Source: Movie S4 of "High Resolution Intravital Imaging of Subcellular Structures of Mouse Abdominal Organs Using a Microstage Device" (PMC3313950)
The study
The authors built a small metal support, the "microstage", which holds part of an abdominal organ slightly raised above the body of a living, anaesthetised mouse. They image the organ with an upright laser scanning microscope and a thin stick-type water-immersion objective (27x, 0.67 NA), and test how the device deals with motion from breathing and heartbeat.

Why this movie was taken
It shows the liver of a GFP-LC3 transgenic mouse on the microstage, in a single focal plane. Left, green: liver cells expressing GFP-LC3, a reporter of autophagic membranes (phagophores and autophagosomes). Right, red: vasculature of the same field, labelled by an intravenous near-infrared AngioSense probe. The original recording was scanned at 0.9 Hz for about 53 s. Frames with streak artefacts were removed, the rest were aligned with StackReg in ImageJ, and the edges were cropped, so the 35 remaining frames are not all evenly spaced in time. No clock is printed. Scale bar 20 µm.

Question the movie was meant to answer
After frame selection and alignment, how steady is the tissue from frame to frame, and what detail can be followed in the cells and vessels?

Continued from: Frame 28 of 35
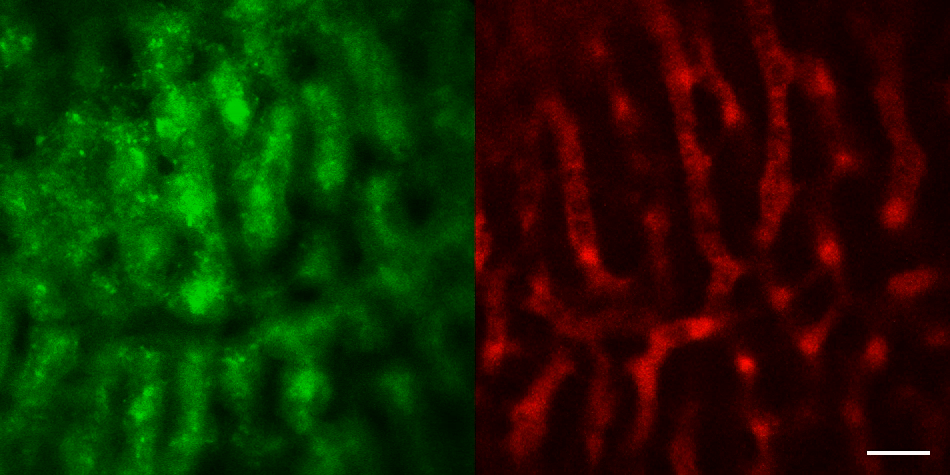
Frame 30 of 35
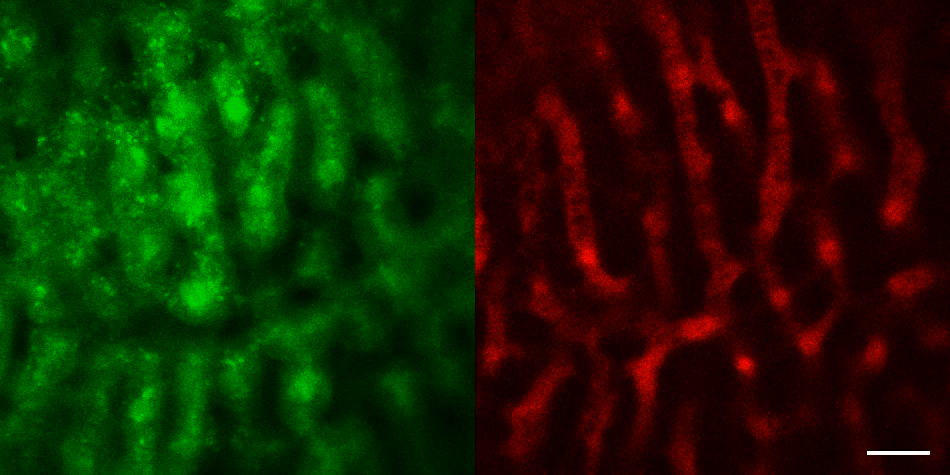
The liver has probably swung back toward the depth it reached a few retained scans ago, because the same group of changes returns together. The right sinusoid's lower end again joins the nearby plasma spot by a thin bridge, the side branch meets the middle sinusoid, and the short vessel to its left lengthens, while the middle sinusoid's lower half and the left part of the crossing vessel dim. Meanwhile the hepatocytes' round void loses a little contrast and puncta change prominence. Most of this happens across the last, roughly 3.3 s step, in which two torn scans were removed. Recurrence of this set suits a jolt, probably a breath, better than vessel tone or autophagy.

In the left sinusoid the column of dark, probe-ringed cells is still the same one, lying just above the bright spot and advancing only about 2 µm in 4.4 s, near 0.4 µm/s. Its direction has not changed although the depth shift has now reversed twice. Dark bars stand out in the upper right sinusoid, probably red cells, and these are not matched between scans, so flow is slow in one sinusoid while it continues in its neighbours.

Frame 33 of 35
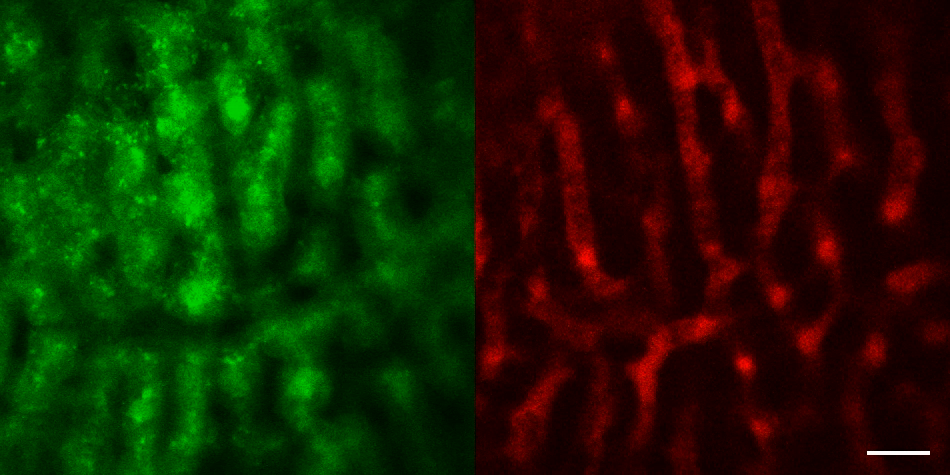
The liver stays close to its displaced depth, while blood is almost stationary in one sinusoid and keeps passing through others. The side branch remains joined to the middle sinusoid, dimming briefly in one scan, and the right sinusoid's link to the nearby plasma spot varies without a steady trend. In this scan, the first after another jolt, the upper tissue is still displaced by about 1 µm and the left part of the crossing vessel brightens slightly, so a new shift may be starting.

In the left sinusoid, the dark cells keep their order above the bright spot and advance only about 1 µm in 4.4 s, slower than before. The persistent spot is therefore not a quickly passing plasma plug, although with flow this slow, trapped plasma at a bend is as likely as a probe-loaded wall cell. In the middle sinusoid, the stretch below the fixed bulge dims, partly refills, then shows a dark band just above the lower junction, probably a red cell or cells. The bars in the upper right sinusoid smooth out.

The hepatocyte plates and puncta-rich cluster stay in register, with no clear autophagic change.

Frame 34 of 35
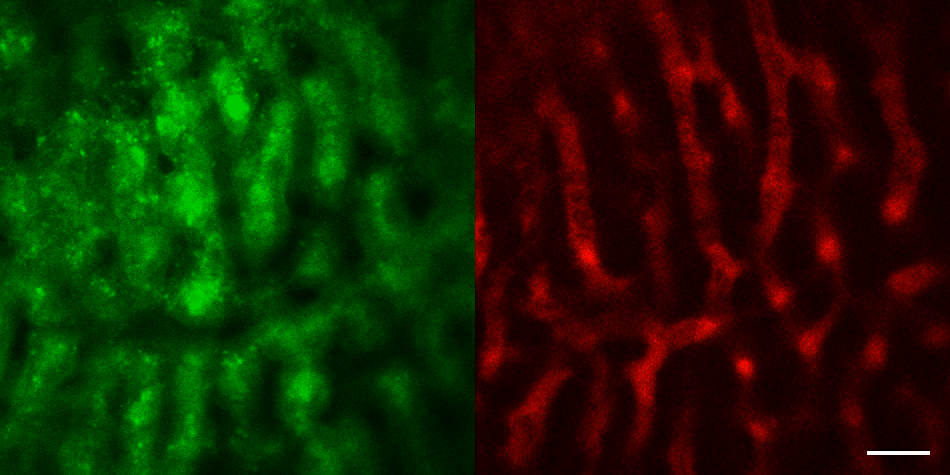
The liver probably begins a partial return in depth while blood cells keep replacing one another in most sinusoids. The hepatocytes' round void is darker again at its old place beside the bright cells, and some puncta near the upper-left edge soften. Yet the side branch stays joined to the middle sinusoid, so the section probably does not match any earlier plane exactly. The void's repeated return at one site, with a faint plasma spot inside it, suits a small vessel passing near the section, with no sign of autophagosome turnover.

In the left sinusoid, a faint probe-ringed core about 5 µm wide, probably a red cell, lies roughly 12 µm above the persistent bright spot. It belongs to the same column as in the last scan, which has moved only about 0.3 µm in 1.1 s, so blood there is close to a standstill. In the middle sinusoid, the dark band just above the lower junction has gone and plasma reaches into the junction, although the stretch above stays dim. That band was therefore probably passing cells, not a narrowing, and flow direction in this sinusoid remains unreadable.

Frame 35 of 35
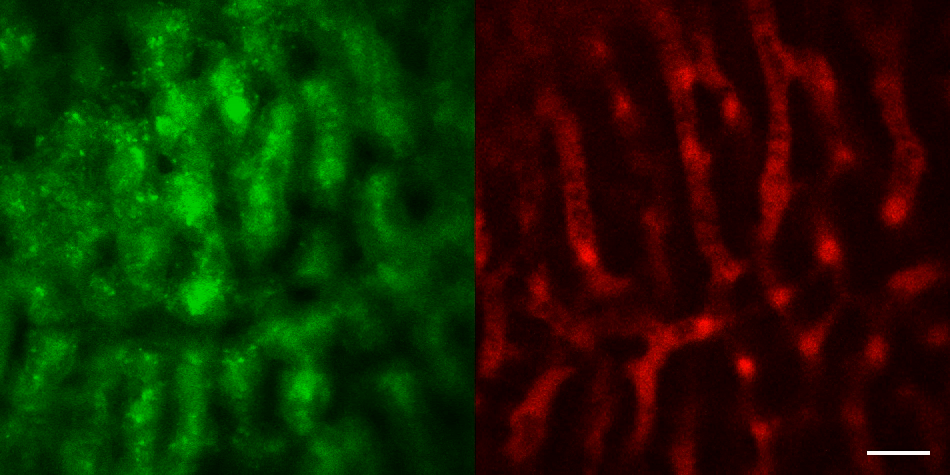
Blood cells and plasma turn over once more in the middle sinusoid, while the left sinusoid's column stays nearly still. In the middle sinusoid, plasma brightens at the fixed bulge, while the stem from its lower junction to the crossing vessel dims, through passing cells or lost focus. In the left sinusoid the faint cells above the bright spot keep their order and move only about 0.3 µm. A probe-rimmed core about 5 µm wide, probably a red cell, appears in the far-right vessel. The liver continues its small return in depth, although the hepatocytes' round void stays visible and the side branch stays joined.

Across the movie, the hepatocyte plates hold laterally well enough to follow vessels, GFP-LC3 patches and many individual puncta. Slow scanning prevents tracking blood cells where flow is fast, but the left sinusoid slows until its cells can be followed for over 20 s, creeping away from its lower end at about 1 µm/s and then about 0.3 µm/s. The movie therefore shows perfusion that is uneven between neighbouring sinusoids, and no clear autophagic response. Residual depth motion limits finer claims, and frame selection makes the tissue look steadier than it was.

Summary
Plates of hepatocytes are fed by sinusoids, whose plasma carries AngioSense while blood cells exclude it. Times come from matching these frames to the companion unaligned recording (Movie S2) at 0.9 Hz; frame 1 is 0 s and frame 35 is 53 s.

The middle and right sinusoids stayed perfused throughout, their dark bars and cores, probably red cells, rearranged between scans, so flow direction there could not be read. The left sinusoid behaved differently. Its contents changed in most early scans and advanced about 7 µm/s between frames 18 and 19 (26–27 s). From frame 21 (30 s) the same cells could be recognised, creeping away from the lower end at about 1 µm/s, then about 0.3 µm/s by frame 35. A plasma-rich stretch in the far-right vessel crept the same way at about 1.5 µm/s in frames 9–14 (11–18 s).

Sinusoid links appeared and faded in groups at frames 10–12 (12–16 s) and 22–35 (31–53 s). Most of these steps coincide with jolts that tore the removed scans every 4–6 s. Breathing is the probable cause, though nothing records it. Many persistent plasma spots lie in GFP-LC3-poor holes, supporting vessels turning through the section.

GFP-LC3 patches, puncta-rich cells and most puncta persisted to frame 35, so the movie shows no clear autophagic response.

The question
Laterally, the aligned tissue is steady: residual shifts are typically about 0.2 µm, rising to about 2 µm locally in the first scan after a jolt (frames 4, 11, 20 and 33). In depth it is less steady: frames 19–22 and 26–27 lie at opposite extremes, with different vessel connections. The tissue gap beneath the crossing vessel is present throughout; the vessel above it changes.

Vessels about 6–8 µm wide, plasma-rich stretches and some blood-cell outlines can be seen. About 70% of puncta averaged over the first three scans are found again within 1 µm near the end (10% expected by chance), but brightness changes with focus. Blood cells can be followed only where flow is slow. The original motion was larger: in Movie S2 each jolt displaces tissue by more than 10 µm, and the intact scans wander by roughly as much over the minute.

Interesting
1. Puncta-rich hepatocytes cluster in one part of the field. They may hold more autophagic membrane through zonation or cell state, but focus, tissue tilt or GFP-LC3 aggregates could contribute. The pattern is clear, its cause uncertain. Z-stacks with zonation markers, lipidation-deficient GFP-LC3 controls and lysosomal inhibition would test it.

2. A GFP-LC3-free void 5–6 µm wide beside bright hepatocytes holds a faint plasma spot of the same outline, and both weaken together around frame 26. It is probably a small sinusoid passing near the section rather than a lipid droplet. I am fairly confident; a z-stack would settle it.

3. Blood nearly stalls in the left sinusoid while its neighbours keep flowing. I am confident of the slowing, which kept one direction while depth shifts reversed, but not of its cause. A lodged leukocyte, wall-cell contraction (stellate cells can regulate sinusoidal flow [PMC5300981]) or pressure from the mount could do it. Faster imaging with labelled leukocytes, and a check of vessels away from the mount, could separate these.

